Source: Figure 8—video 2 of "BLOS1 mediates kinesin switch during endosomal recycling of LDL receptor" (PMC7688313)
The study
The authors ask what BLOS1, a protein subunit shared by the BLOC-1 and BORC complexes, does in the trafficking of the LDL receptor in liver cells. They use liver-specific knockout mice, primary mouse hepatocytes and the human liver cell line Hep G2, and study microtubule motors of the kinesin family.

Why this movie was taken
To film BLOS1 together with microtubules in live Hep G2 cells. Green is BLOS1-GFP, expressed from a plasmid; red is Tubulin-Tracker, a dye that labels microtubules. No knockdown or drug treatment is stated. The large left panel is the overview (scale bar 10 µm); the two small right panels are magnified views of two regions, later labelled A and B and marked by dashed boxes on the overview. Frames are 0.14 s apart. Printed clocks appear to be min:s. In the last frame the overview reads 00:00 while the clock beside the magnified panels reads 01:23, so the panels may not play in step. The microscope and focal depth for this movie are not stated.

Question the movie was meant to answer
How do BLOS1-GFP puncta behave over time, in position and brightness, relative to the microtubules?

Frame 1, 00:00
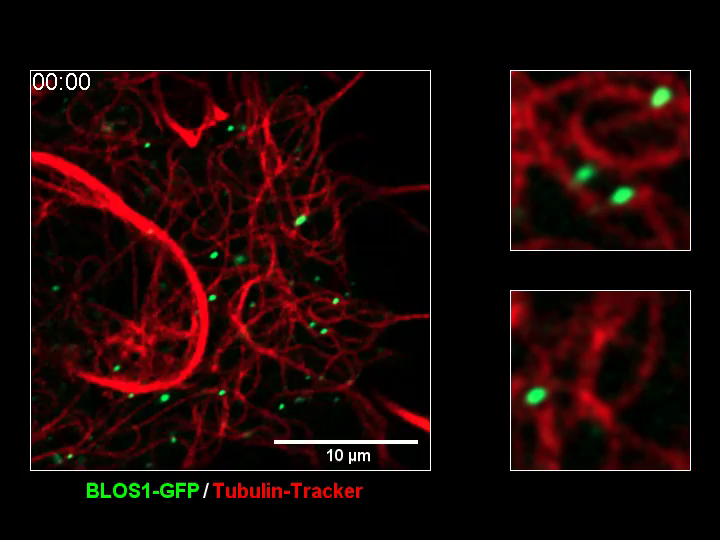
Hep G2 cells, like hepatocytes, take up LDL through its receptor, which must be returned to the surface on endosomal carriers or else be degraded in lysosomes. Microtubules are the tracks for this traffic, with kinesins mostly carrying cargo toward plus ends and dynein carrying it back. BLOS1 sits at a junction: in other work, BLOC-1 shapes recycling carriers from endosomes, while BORC recruits Arl8 to lysosomes and so couples them to kinesins. The movie asks whether BLOS1-bearing structures use these tracks.

At the start, BLOS1-GFP is concentrated in a couple of dozen discrete puncta of differing brightness, scattered through the cytoplasm with no obvious single cluster. They are probably BLOS1 complexes on small endosomes or lysosomes, but no organelle marker identifies them. Tubulin-Tracker shows a dense, looping microtubule mesh, a thick curved bundle and strands extending outward. In the magnified regions, several puncta lie on or beside microtubules, as attached cargo would, though in so dense a mesh some would do so by chance. Their similar slant probably comes from imaging, so it should not be read as tubulation. Only later frames can separate directed runs from tethering or diffusion, and true brightness changes from drift out of focus.

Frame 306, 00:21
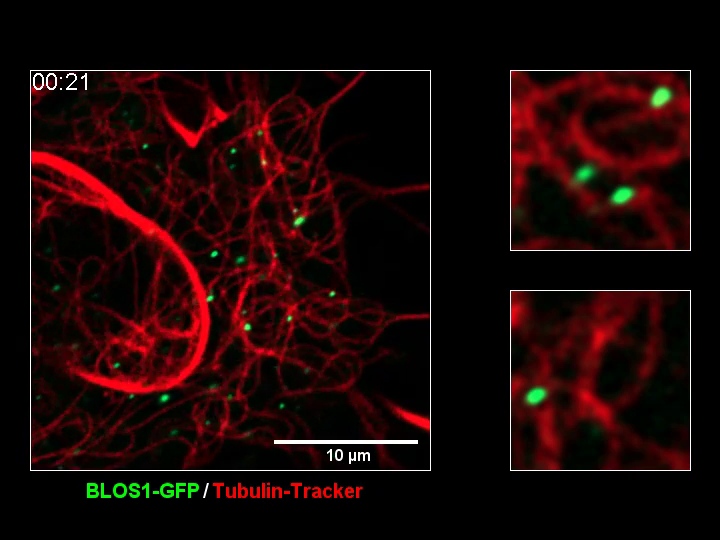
BLOS1-GFP structures now separate into held and mobile ones, and one mobile punctum is captured. Beside the long strand it hovers within about a micrometre from 10 s, drawing nearer and falling back, then reaches the strand at about 16 s and holds there within 0.1 µm until 21 s. This looks like a search followed by attachment to a microtubule, by a motor or another tether; a second small punctum nearby leaves its identity a little uncertain. The large punctum near the cell's outer side and the pair beside the thick bundle shift only fractions of a micrometre, as expected if tethered or paused.

A punctum at the curved bundle flashes at 1 to 3 s, returns faintly at 10 s, is bright by 14 s and then stays. Re-emergence at nearly the same place favours an anchored carrier moving through focus over new accumulation of BLOS1.

The thick bundle barely moves and finer strands bend, but too little to explain the turnover of peripheral puncta. Stop-and-go transport on endosomes or lysosomes is a probable cause. The magnified views are frozen at their first frame, so their stillness is not evidence of tethering.

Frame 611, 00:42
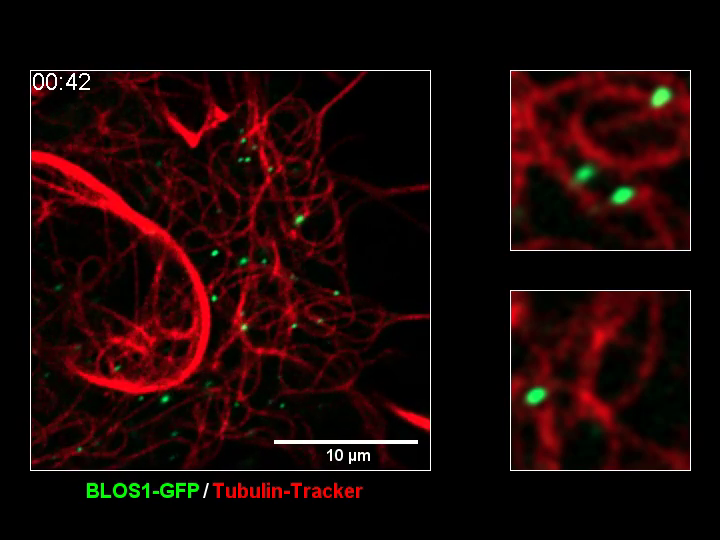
BLOS1-GFP attachments differ in lifetime: the large outer punctum and several near the thick bundle hold for another 21 s, while the punctum captured on the long strand lets go after about 9 s, leaving the strand at 25 s. A long hold therefore need not be permanent. One punctum beside the thick bundle sits about 0.3 µm clear of its edge, nears the edge at 27 to 29 s and backs off by 31 s, so it is probably tethered loosely or to a finer microtubule.

The peripheral mesh turns over faster. Beside the long strand only a few faint puncta are present at 39 s, yet a group of about four to six has appeared by 42 s. Rapid delivery along microtubules could do this, but no path is visible, and arrival from another depth fits equally well.

The punctum on the curved bundle almost vanishes at 30 s, returns at 35 s, fades, and is bright again at 42 s, always within about 0.3 µm. Because it recovers while its neighbours stay bright, bleaching or whole-cell focus drift cannot explain it; vertical movement of an anchored carrier is the simplest cause, though BLOS1 exchange remains possible. The thick bundle keeps its course while finer strands bend and rearrange.

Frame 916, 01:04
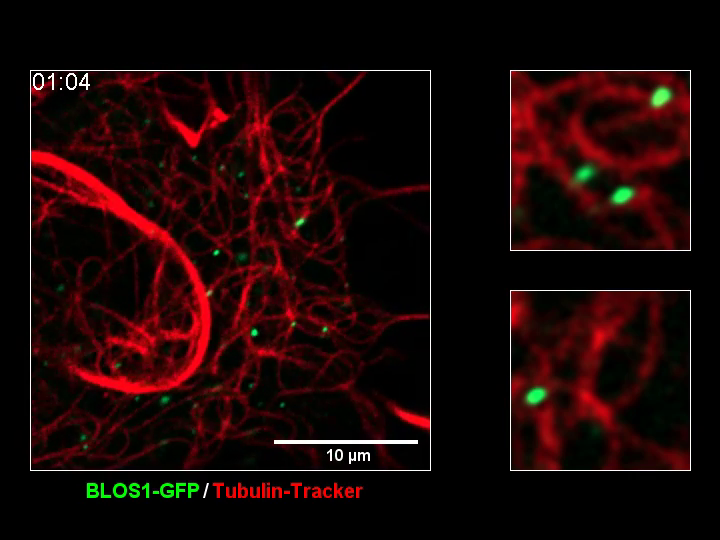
BLOS1-GFP structures keep exchanging between hold and release, and one now appears to dock. The punctum that had been slightly clear of the thick bundle moves about 0.6 µm along and onto its edge between 44 and 50 s, overlaps the bundle at 53 to 57 s, and is still at the edge, fainter, at 64 s. This fits capture by a microtubule or a short motor step, though overlap in projection could mimic contact. The large outer punctum and another beside the bundle hold their places.

The group beside the long strand thins to one or none by 49 s, and faint puncta in changing arrangements replace it. The punctum on the curved bundle fades by 44 s but is back, bright, at nearly the same place from 54 to 59 s. It fades once more and reappears at 62 s about half a micrometre away, where it stays, off the bundle, to 64 s. Return to one site suggests the same tethered carrier, and the later shift suggests the tether slackened or was released.

A neighbouring punctum dims, brightens at 49 s, then fades into a broader blur, which favours vertical movement over BLOS1 loss. The thick bundle stays in place while the finer strands flex.

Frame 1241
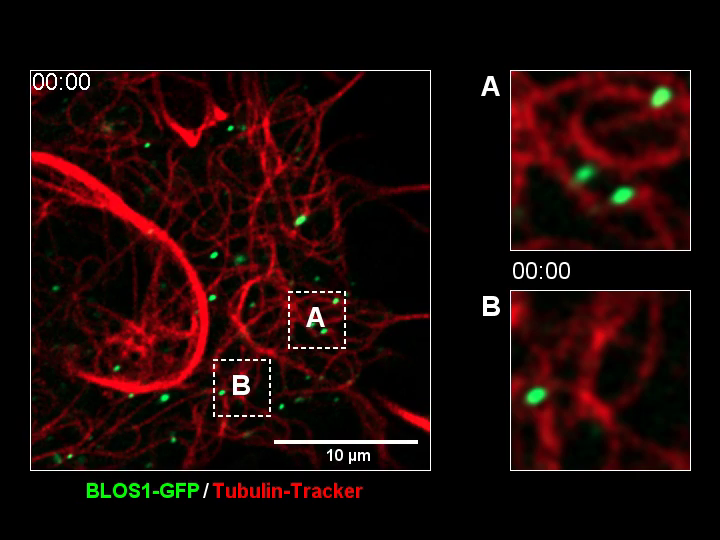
BLOS1-GFP structures keep pausing and making short shifts up to 83 s. The punctum that docked earlier no longer overlaps the thick bundle but stays at its edge, at most about 0.2 µm clear, as expected for a loose tether. The one that had left the curved bundle nearly vanishes from 71 to 74 s, returns at almost the same place by 75 s, then shifts roughly 0.7 µm to the bundle's edge between 80 and 83 s. This could be a brief motor step or capture, but one short displacement cannot show direction. Its blurred neighbour sharpens, blurs and sharpens again in place, strengthening the case for vertical movement over BLOS1 loss.

The overview has now restarted at 00:00, so its abrupt change is not biological. Comparing start with end, the large outer punctum endures at unchanged brightness, but other held puncta fade steadily, two by about 60%, while the tubulin signal does not. Gradual bleaching, or slow BLOS1 loss, therefore lies beneath the quick flicker. The punctum in region B is absent from its starting position by 83 s. The curved bundle and finer strands have rearranged, so some puncta may be carried by moving tracks.

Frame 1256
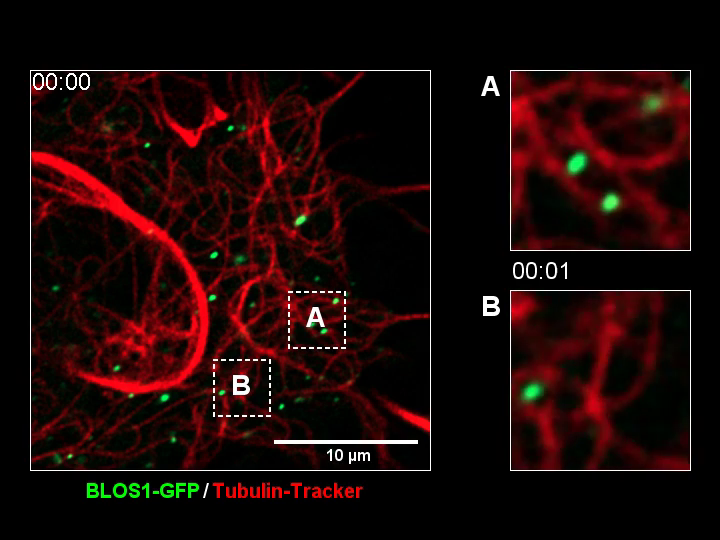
BLOS1-GFP structures in the magnified regions jiggle and flicker within about a second, so the "held" state includes small, fast movements. The magnified views are now replaying from 00:00 while the overview is frozen, so this is a closer look at the movie's start.

In region A, the lowest punctum shifts about 0.3 µm, mostly toward the cell interior, and ends over a thin microtubule. A short motor step would fit, but so would constrained diffusion or movement of the microtubule, because the strands here also shift. Its left neighbour fades, then returns bright about 0.3 µm away, just as the uppermost punctum dims. Such unsynchronised, reversible changes argue against bleaching or whole-field focus drift. Recovery this quick makes BLOS1 exchange unlikely and supports vertical bobbing of each carrier.

The region B punctum dims and recovers too but moves only about 0.1 µm, consistent with a tether, while nearby microtubules bend and realign.

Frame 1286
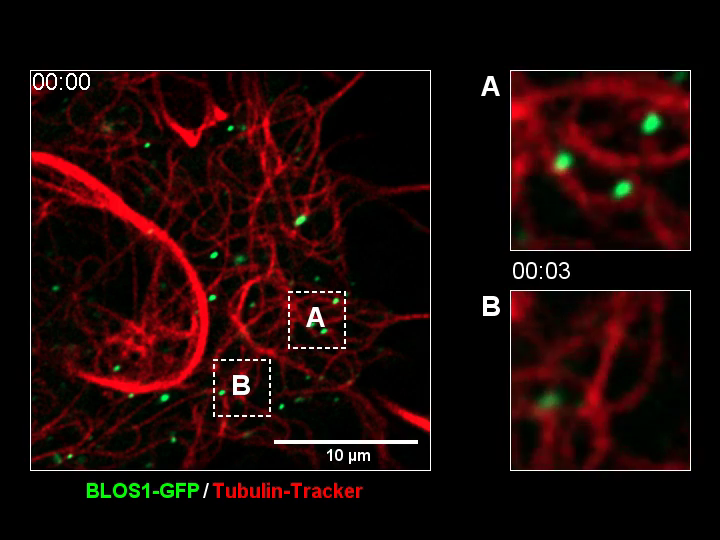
BLOS1-GFP structures in the magnified regions make independent submicrometre excursions over about 2 s, so the same carriers can pause and then move quickly. In region A, the uppermost punctum brightens early and stays nearly in place, then shifts roughly 0.4 µm within about the last second, into the space enclosed by a microtubule loop. That is fast enough for a motor step, but it follows no resolved microtubule, so release and diffusion remain possible.

The lowest punctum reverses its earlier inward shift: it wanders, then moves outward and ends on a strand that has itself become more curved. This back-and-forth weakens the case for a sustained motor run and fits constrained motion or a moving track. Its left neighbour drifts about 0.3 µm inward, staying on or beside a microtubule.

The region B punctum flares briefly, then dims, while shifting about 0.4 µm away from the thick bundle, so my "tether" must be loose or intermittent. Its unsynchronised flicker again favours vertical movement over BLOS1 loss.

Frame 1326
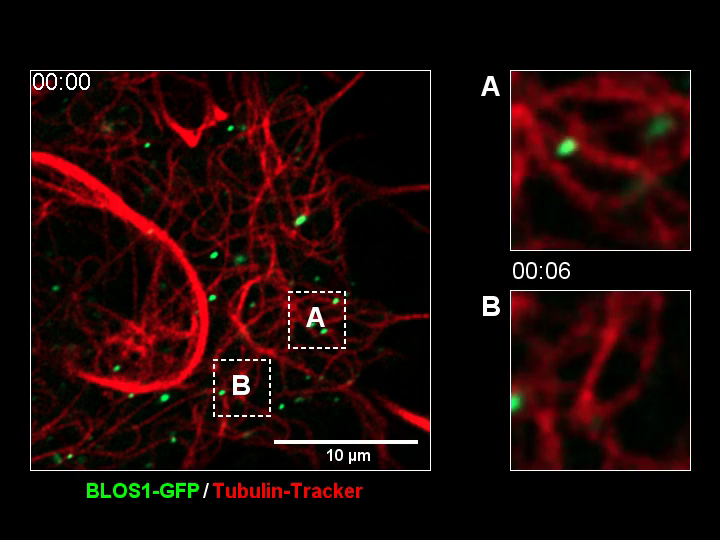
BLOS1-GFP structures now make the clearest directional shift yet in the magnified views, although still a short one. The region B punctum reverses its earlier excursion and moves about 0.7 µm inward, toward the thick bundle's side. It goes in two steps separated by a pause, brightens on the way and reaches the crop edge by about 5 s. Motor stepping on the faint strand crossing here is plausible, but that track is poorly resolved and its polarity is unknown, so neither dynein nor kinesin can be assigned.

In region A, the uppermost punctum drifts about 0.5 µm inward, swings back outward slightly farther, then dims, much like a confined or loosely tethered carrier. The lowest fades near a microtubule crossing, partly recovers at 5 s and fades again, while the left one stays bright and ends on the looped microtubule. The A puncta share some sideways shifts as strands bend, so part of their motion may be the network's. B's opposite movement rules out a single whole-field drift.

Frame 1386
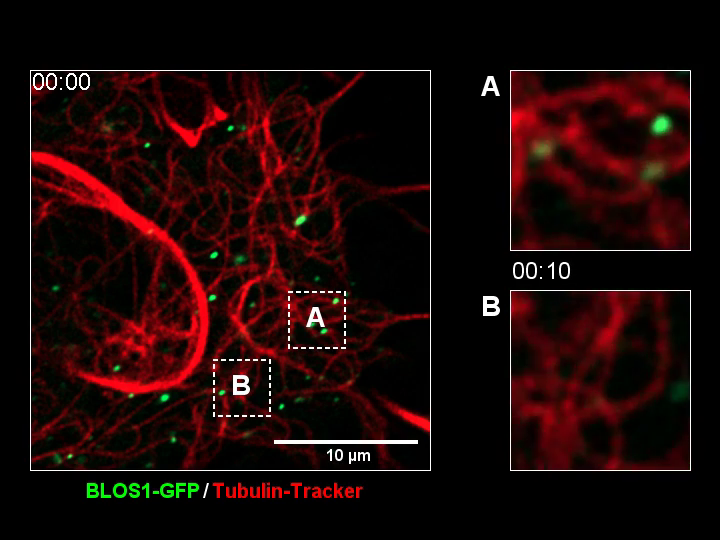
BLOS1-GFP carriers keep making short, reversible excursions, with no sustained run even where microtubules are well resolved. In region A, the uppermost punctum regains brightness by 7 s, drifts about 0.5 µm inward by 8 s, then returns almost to its 6 s position, as expected for confined diffusion or a loose tether. Its left neighbour instead shifts about 0.5 µm inward by 7 s, then holds beside a microtubule while its brightness fluctuates, fading by 10 s; a motor step followed by a pause would fit. Because one returns while the other stays, shared network motion cannot explain both.

The lowest carrier re-emerges, still faint, as it shifts about 0.5 µm toward the uppermost one. It stays near a microtubule crossing that is itself reshaping, so passive carriage is plausible.

Region B's punctum leaves the crop but not the area: the overview of the same seconds shows it stalling about 0.3 µm beyond the region's inner edge and blurring, so it seems to be held again. A second carrier, bright at 7 s and then faint, hovers at the opposite side; both are visible together, so they are different carriers. Microtubules there bend into a rounder loop, again showing that the tracks move on this timescale.

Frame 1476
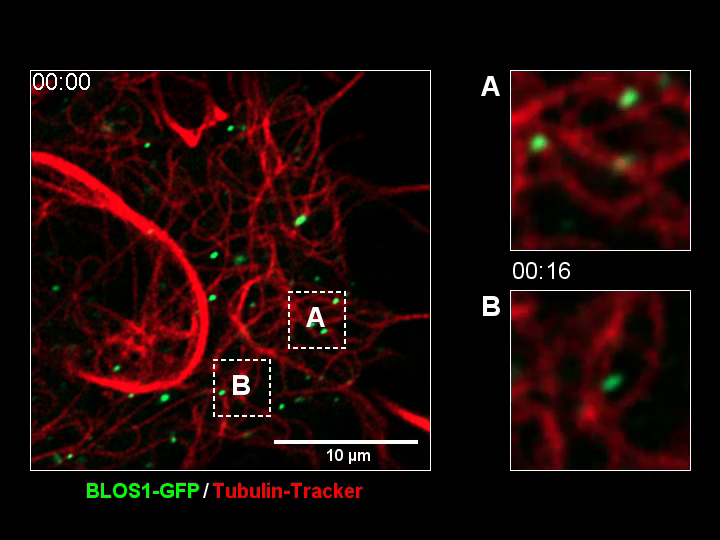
A BLOS1-GFP carrier now makes a run long and steady enough to suggest motor transport. In region B, the second carrier steps just outside the region at 12 s, as the overview of the same seconds shows, and then moves about 2 µm inward by 16 s, flickering on the way. It meets the loop's outer strand at 14 s and travels alongside its lower curve toward the junction. At roughly 0.5 µm/s, this is within the range of motor transport known from other cells, and a curved path beside one microtubule is hard to explain by free diffusion. It is blurred at 14 to 15 s, so close contact throughout is not shown.

In region A, the lowest carrier shifts about 0.8 µm inward from 13 to 15 s, but not simply along the loop's strand: it dips about 0.3 µm off it at 14 s, brightening, and rejoins it, blurred, by 15 s. Detachment and recapture, or wandering at a loose tether, would fit better than one run. The uppermost takes a quick step of about 0.4 µm near 13 s, while the left one stays nearly in place and brightens by 14 s. In this looping mesh, polarity cannot be assumed, so inward travel does not identify dynein.

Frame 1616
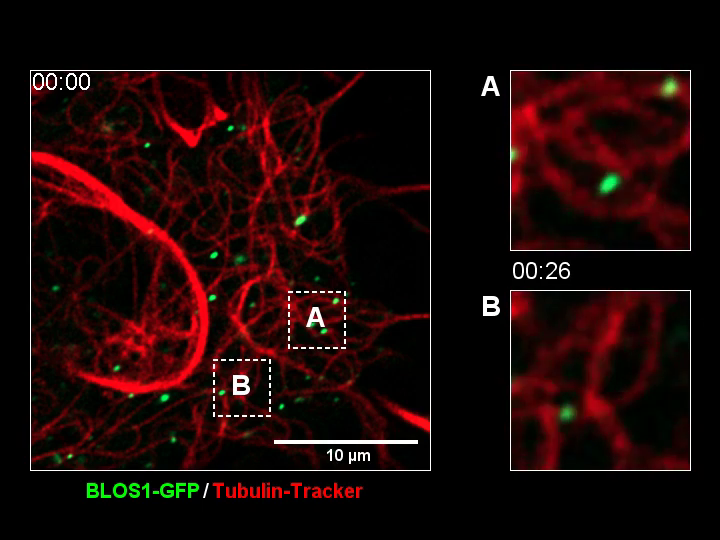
BLOS1-GFP carriers now extend a run, pause and reverse, so movement here is bidirectional rather than steadily inward. In region B, the second carrier continues about 1.2 µm inward by 19 s, passing the microtubule junction, which makes the whole run near 3 µm since 12 s. It then wanders within about half a micrometre near an adjoining strand until 23 s, jumps about 0.9 µm back onto the junction by 24 s, and returns about 0.7 µm by 26 s. Switching between opposing motors or between tracks at the junction would fit, but a loose tether could also explain it. A blurred punctum at the region's inner edge, where the first carrier had stalled, is visible at the same time, so the two have not been exchanged.

In region A, the uppermost carrier wanders and ends about 0.8 µm farther outward, while the left one moves about 0.5 µm inward and stalls at the crop edge; these opposite shifts cannot come from whole-cell drift. The lowest alternates between blur over converging strands and sharp, bright appearances at 19, 20 and 24 s, shifting by up to half a micrometre between them. At 26 s it is bright again about 0.7 µm inward, between strands of the reshaping loop. Repeated return supports movement through focus more than BLOS1 recruitment, without clear microtubule attachment.

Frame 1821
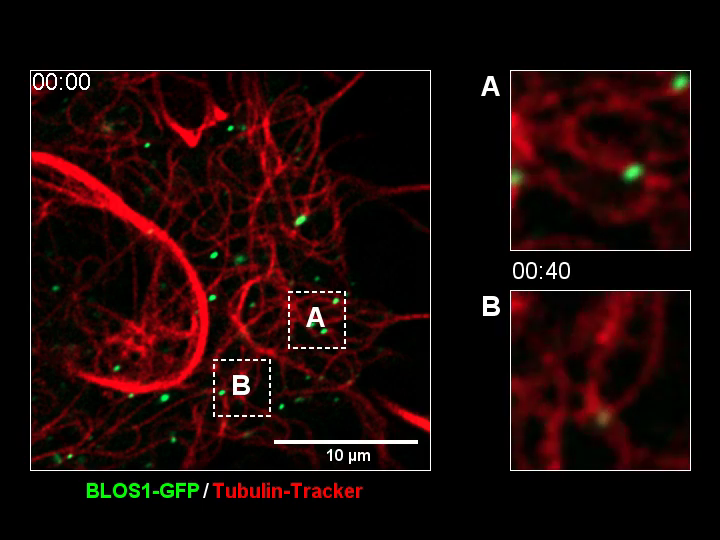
A BLOS1-GFP carrier now appears to follow a resolved microtubule out and back, the best evidence so far for bidirectional movement on one track. In region B, the punctum is beside the strand above the junction at 28 s, swings about 0.3 µm off it at 29 s and fades. At 30 s a bright punctum, probably the same one, lies on that strand about 1.3 µm farther out. It slides back about 0.5 µm by 31 s and stays on the strand, with dim intervals, until 35 s. It then moves about 1 µm along it to the junction by 38 s and holds there. Alternating kinesin and dynein pulls would fit, though diffusion along the microtubule could also do this, and the faint phases leave identity uncertain.

In region A, the lowest carrier drifts between strands until 31 s, then shifts about 0.5 µm onto the loop's inner strand by 33 s, probably capture. It reappears bright about 0.6 µm farther along that strand by 40 s, after dimming. The uppermost hovers at the crop edge.

Three magnified carriers are faint together at 35 s, but held puncta elsewhere in the cell do not dim then, so this is coincidence or local movement rather than a focus shift of the whole cell.

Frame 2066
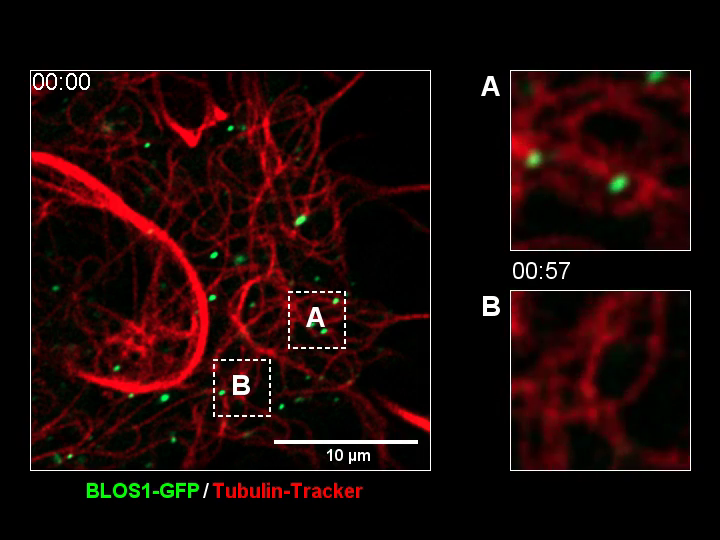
BLOS1-GFP carriers lose their apparent track contacts in this interval, so those contacts look brief. In region A, the lowest carrier flickers over the loop's inner strand at 43 s, about 0.5 µm inward of its 40 s position. It sits clear of that strand at 46 s, fades again at 49 s, then wanders brightly within the loop and ends only about 0.4 µm from its starting point. This looks like confined diffusion, or bobbing on a loose tether, so the capture was transient at best.

The left carrier stays beside a bright microtubule bundle until 52 s, then shifts about 0.7 µm by 57 s, mostly along the bundle, which could be a short motor step.

Region B's carrier makes one more excursion before it is lost. It leaves the junction at 41 s, goes about 0.9 µm inward, and lingers there, sharp, until 44 s. A bright punctum is then on the junction, and within another half second slightly up the strand it had followed before, a return of about 1 µm. After that a blur drifts inside the loop and small puncta flash for a frame or two at 47 to 50 s; by 57 s none persists. Because A's carriers are bright then, whole-field defocus is unlikely; the B carrier probably moved out of focus or out of the region. The junction's loop persists but widens, so track loss need not explain its departure.

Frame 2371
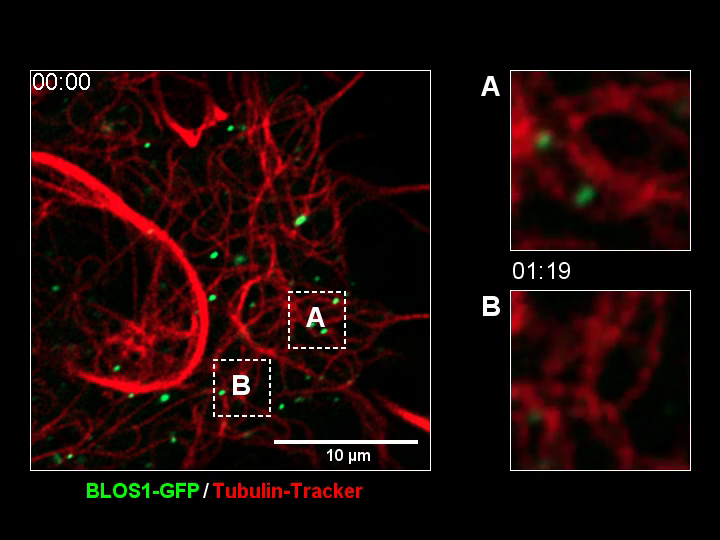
BLOS1-GFP carriers in region A now move in opposite directions through the same patch of microtubules, so each must be driven or released independently. The lowest fades at 59 to 60 s, reappears about 0.5 µm outward by 61 s, then works back roughly 1.3 µm inward by 79 s. Most of that is slow and halting, with a small reversal at 72 to 75 s and a final step of about 0.6 µm. Its left neighbour drifts inward to the crop edge by 64 s, then goes about 0.9 µm outward by 72 s before turning aside and back toward the loop's rim. Network or whole-cell drift cannot explain both. Intermittent dynein and kinesin pulls could, but neither carrier clearly follows one strand, so confined diffusion remains possible.

The uppermost carrier leaves view by 64 s. The other two dim by 79 s while microtubules stay visible; vertical movement and gradual bleaching probably both contribute.

Region B shows changing spots that sharpen only for a frame or two, near the loop at 62 s and inside it at 64 s, so its shuttling carrier has not identifiably returned, although the microtubule loop persists. A punctum also brightens at the region's inner edge at 62 to 64 s, where the first carrier had stalled.

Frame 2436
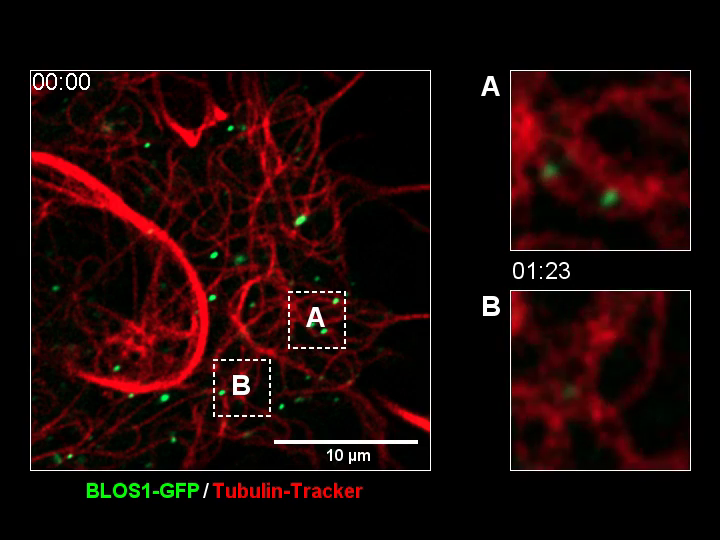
BLOS1-GFP carriers in region A end the movie still making short, independent shifts among the microtubules. The outer one moves about 0.4 µm farther outward, in a quick step between 80 and 81 s, then stays almost in place beside the loop's rim. A brief motor step followed by a pause or tether would fit, though the strand is too blurred to confirm attachment. The inner one works haltingly about 0.6 µm across that direction, with small reversals, more like confined diffusion.

Both carriers stay sharp but reach only about half of the brightness they had in the first seconds. Sharpness argues against simple defocus, so gradual bleaching is the likeliest cause, with slow BLOS1 loss not excluded. Region B has only a faint spot near a strand, consistent with its shuttling carrier having left the focal plane or the region.

Overall, the carriers mostly roam within about half a micrometre over tens of seconds, with rare longer runs beside microtubules. The movie supports intermittent, partly bidirectional motion, but it identifies neither the organelle nor the motor, and it cannot show that BLOS1 drives the movement.

